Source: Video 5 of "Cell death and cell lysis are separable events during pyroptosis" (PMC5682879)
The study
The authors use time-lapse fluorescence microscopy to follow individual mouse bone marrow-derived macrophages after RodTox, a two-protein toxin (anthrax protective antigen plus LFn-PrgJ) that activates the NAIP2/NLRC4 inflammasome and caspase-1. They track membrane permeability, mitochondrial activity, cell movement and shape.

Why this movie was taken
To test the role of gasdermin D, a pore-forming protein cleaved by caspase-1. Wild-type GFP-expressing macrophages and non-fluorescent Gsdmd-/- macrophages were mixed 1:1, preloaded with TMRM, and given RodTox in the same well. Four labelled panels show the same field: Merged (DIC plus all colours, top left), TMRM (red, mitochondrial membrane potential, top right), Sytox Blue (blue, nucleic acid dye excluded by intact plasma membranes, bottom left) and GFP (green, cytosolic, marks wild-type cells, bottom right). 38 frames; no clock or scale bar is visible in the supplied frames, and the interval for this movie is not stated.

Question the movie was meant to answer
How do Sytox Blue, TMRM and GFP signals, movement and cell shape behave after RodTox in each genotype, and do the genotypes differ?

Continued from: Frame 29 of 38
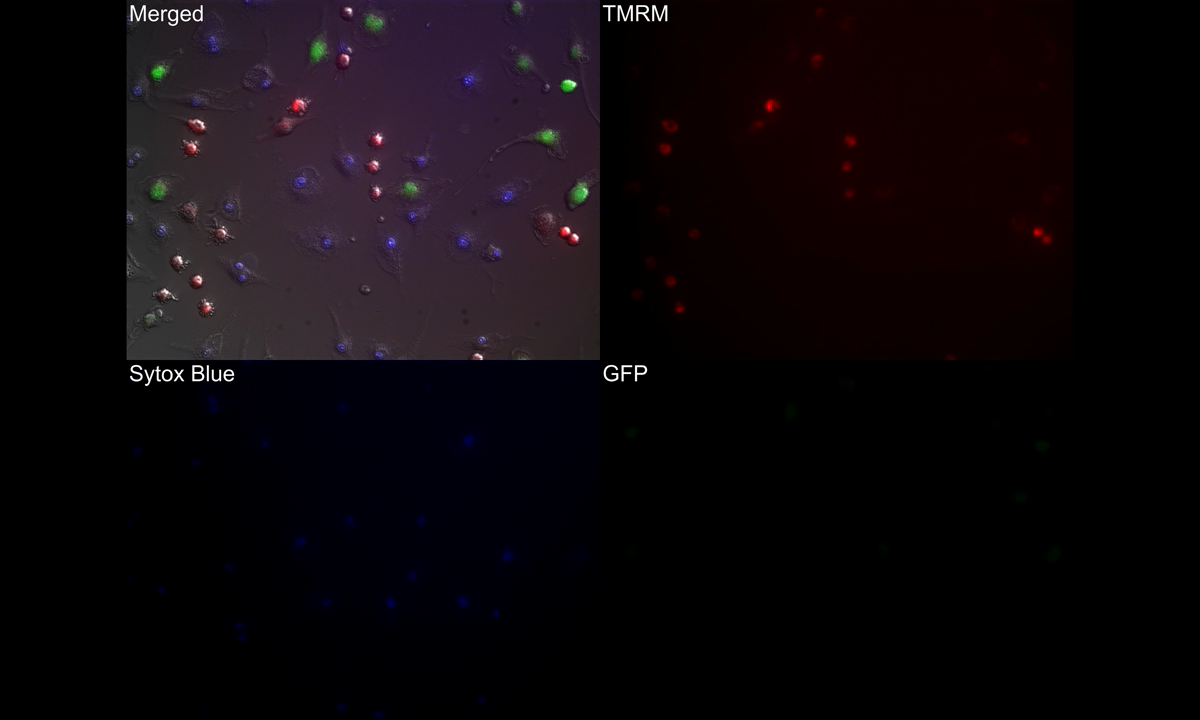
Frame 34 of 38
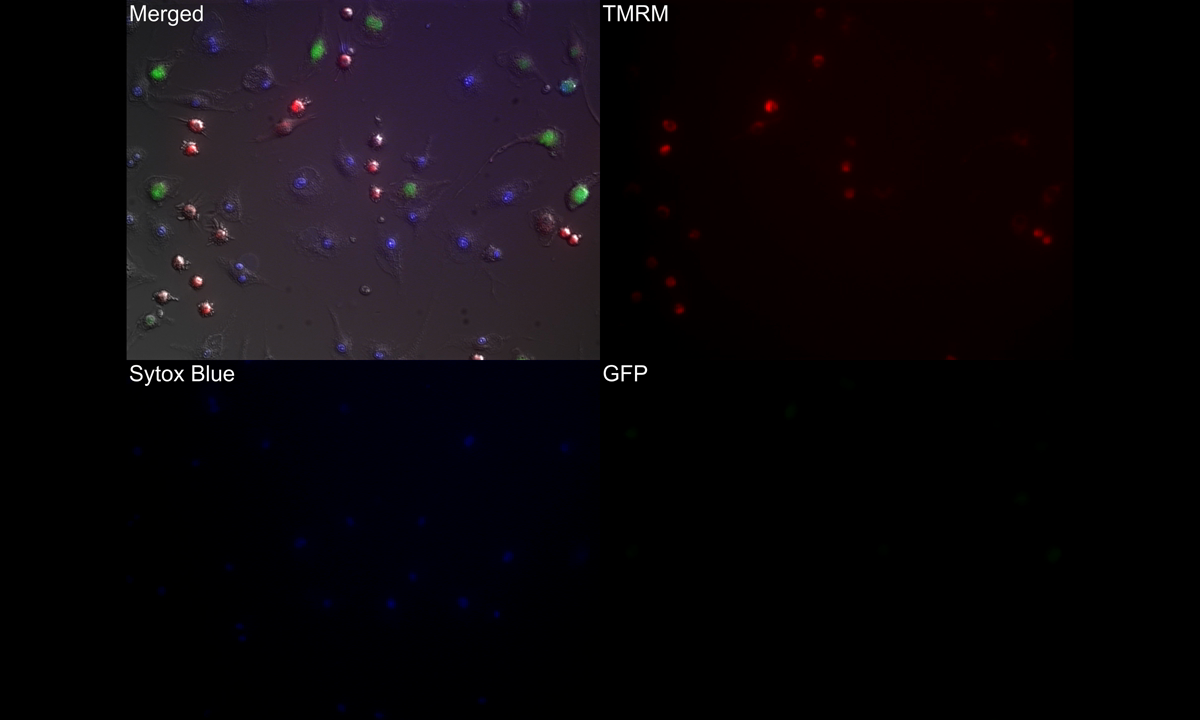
Gasdermin D-competent macrophages had paused rather than finished opening. The compact, GFP-bright cell keeps its TMRM for about two more frames, then loses it over the next two as Sytox Blue enters and GFP drops sharply, leaving a dimmer signal within its outline. Its depolarisation thus accompanies membrane opening, as in the earlier wave. The other GFP-bright survivors keep GFP and show no stained nucleus. In the once-depolarised cell near the rounded pair, TMRM has returned to nearly its starting level, a real recovery of potential, although the diffuse haze in the Sytox channel is growing.

A GFP-negative macrophage now breaks the knockout pattern. The end cell of the rounded trio, after reaching about four times its starting TMRM, loses most of it over about five frames while its neighbours keep rising. It stays compact without a clearly stained nucleus, so mitochondria can depolarise without gasdermin D; in other work caspase-1 does this in such cells through Bid [PMC6505044]. The adjoining rounded pair also roughens and dims by more than a third while excluding Sytox. Gasdermin D thus appears more closely tied to membrane opening than to mitochondrial failure.

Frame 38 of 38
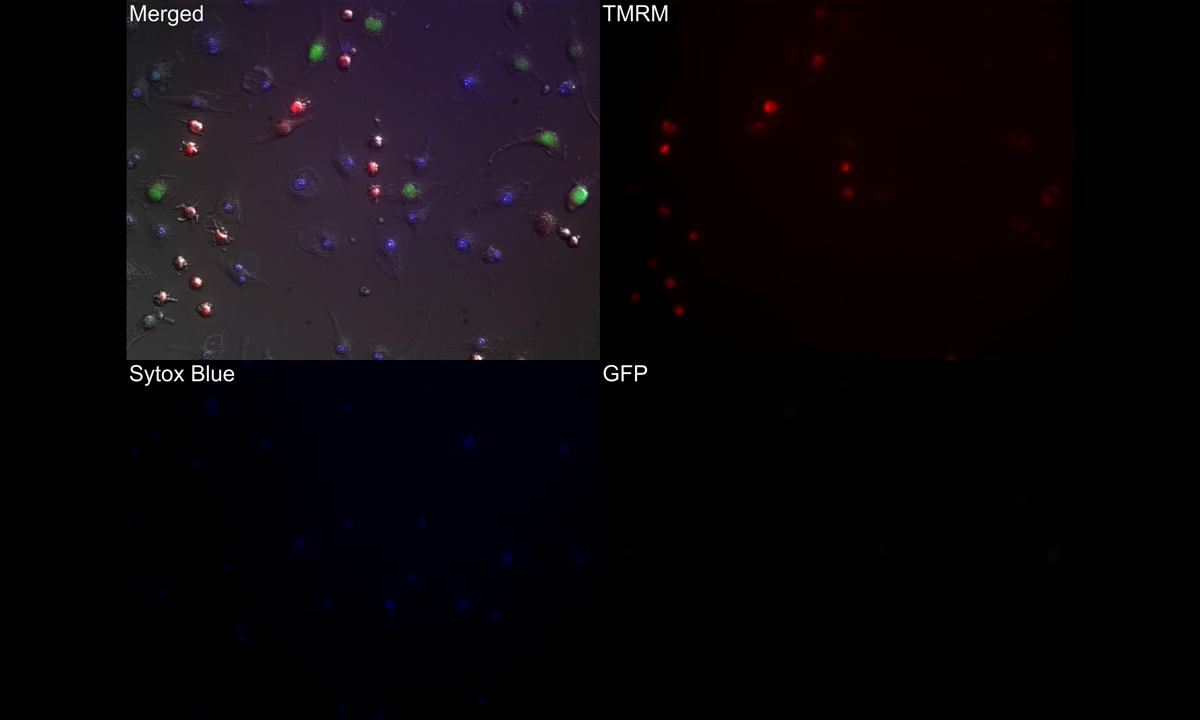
The two genotypes end the movie in different kinds of failure. In gasdermin D-competent macrophages, membrane opening is still under way. The compact cell that had just admitted Sytox Blue loses its remaining GFP within about one frame. Another GFP-bright cell loses TMRM one frame before its nucleus takes up Sytox, and its GFP is nearly gone one frame later. Several wild-type cells still hold GFP, so onset remains staggered. One of them, depolarised earlier, now exceeds its starting TMRM but has a diffuse Sytox-channel signal, perhaps slow dye leakage.

Among gasdermin D-deficient macrophages, the roughened pair loses nearly all its TMRM, most abruptly over the last three frames, yet both cells stay compact and exclude Sytox. The earlier depolarised cell of the rounded trio gains only a faint central blue signal, about a quarter that of nearby dead wild-type nuclei, so mitochondrial failure does not quickly open the membrane widely. Most other knockouts remain contracted with TMRM above its start. Caspase-1 or caspase-8 driving an apoptotic programme, as reported in such cells [PMC7408007], could explain this, but the movie does not test those enzymes.

Within this window, losing gasdermin D prevents strong dye entry without protecting cell shape, and mitochondrial loss is delayed in some cells rather than abolished; later lysis remains possible.

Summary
RodTox delivers PrgJ to the cytosol, activating NAIP2/NLRC4 and then caspase-1. In other work, caspase-1 cleaves gasdermin D, which forms pores in the plasma membrane. Here, wild-type macrophages admit Sytox Blue one by one: the first by frame 2, about twenty by frame 14, a few more by 19, none from 20 to 32, then two more at 33 and 37. TMRM usually collapses within about one frame of dye entry, and unopened wild-type cells mostly keep theirs. GFP leaves one to nine frames after Sytox enters, sometimes within a single frame once it starts, and the emptied cells stay attached as flattened remains. About ten wild-type cells still hold GFP at the end.

Gsdmd-/- macrophages respond differently. From about frames 5–7 in rounded cells, and in most knockouts by frame 24, TMRM rises to several times its start. From about frame 14, and clearly by 19–29, many pull in their processes and become compact and rough-edged while excluding Sytox. Between frames 28 and 38, one cell of the rounded trio and a rounded pair lose nearly all TMRM without strong dye entry. Because no frame interval is given, these times cannot be converted to minutes.

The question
The movie largely answers the question. Membrane permeability differs clearly: about 25 wild-type cells admit Sytox and then lose GFP, whereas no attached Gsdmd-/- cell seen alive at the start shows strong nuclear staining; one gains only a faint signal after depolarising. Shape differs too: dying wild-type cells mostly stay spread, while many knockouts contract (frames 19–29). TMRM collapses at wild-type permeabilisation but rises in most knockouts and is lost in only three, late (frames 28–38). Movement also differs: local frame-to-frame shape and texture change fades over about five frames after Sytox entry to under a tenth of its earlier level, whereas most knockouts stay active. Migration speed was not measured. One field, no toxin-free control and uneven illumination limit the conclusion, and GFP loss makes dead wild-type cells resemble knockouts.

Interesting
First, Sytox entry and GFP escape are separated by variable delays, and one swollen cell's bulge holds GFP after its body empties (frames 19–24). This may reflect slow pore growth, membrane repair or a later tear. I am confident of the delay but unsure of its cause; graded dextrans, extracellular calcium removal and NINJ1 knockout could test it.

Second, knockouts gain TMRM signal and contract well before some lose it. Packing into a thicker cell cannot be the whole cause, because already rounded cells brighten and one spindle cell brightens before it shortens. Apoptosis that pore formation normally pre-empts is likely: other work finds caspase-1-driven apoptosis in Gsdmd-/- macrophages [PMC6505044, PMC7408007]. The sequence is clear, but hyperpolarisation is a guess. Caspase-3/7 reporters, caspase inhibitors, a ratiometric potential dye and toxin-free knockouts would test it.

Third, one wild-type cell loses about two thirds of its TMRM by frame 19, then regains it by 34–38 while keeping GFP and gaining a diffuse Sytox-channel haze. Transient pores that were repaired could explain this; removal of gasdermin D pores has been reported in human cell lines [PMC12501301]. It is a single cell, so confidence is low; calcium imaging, ESCRT reporters and longer recording could distinguish repair from slow leakage.

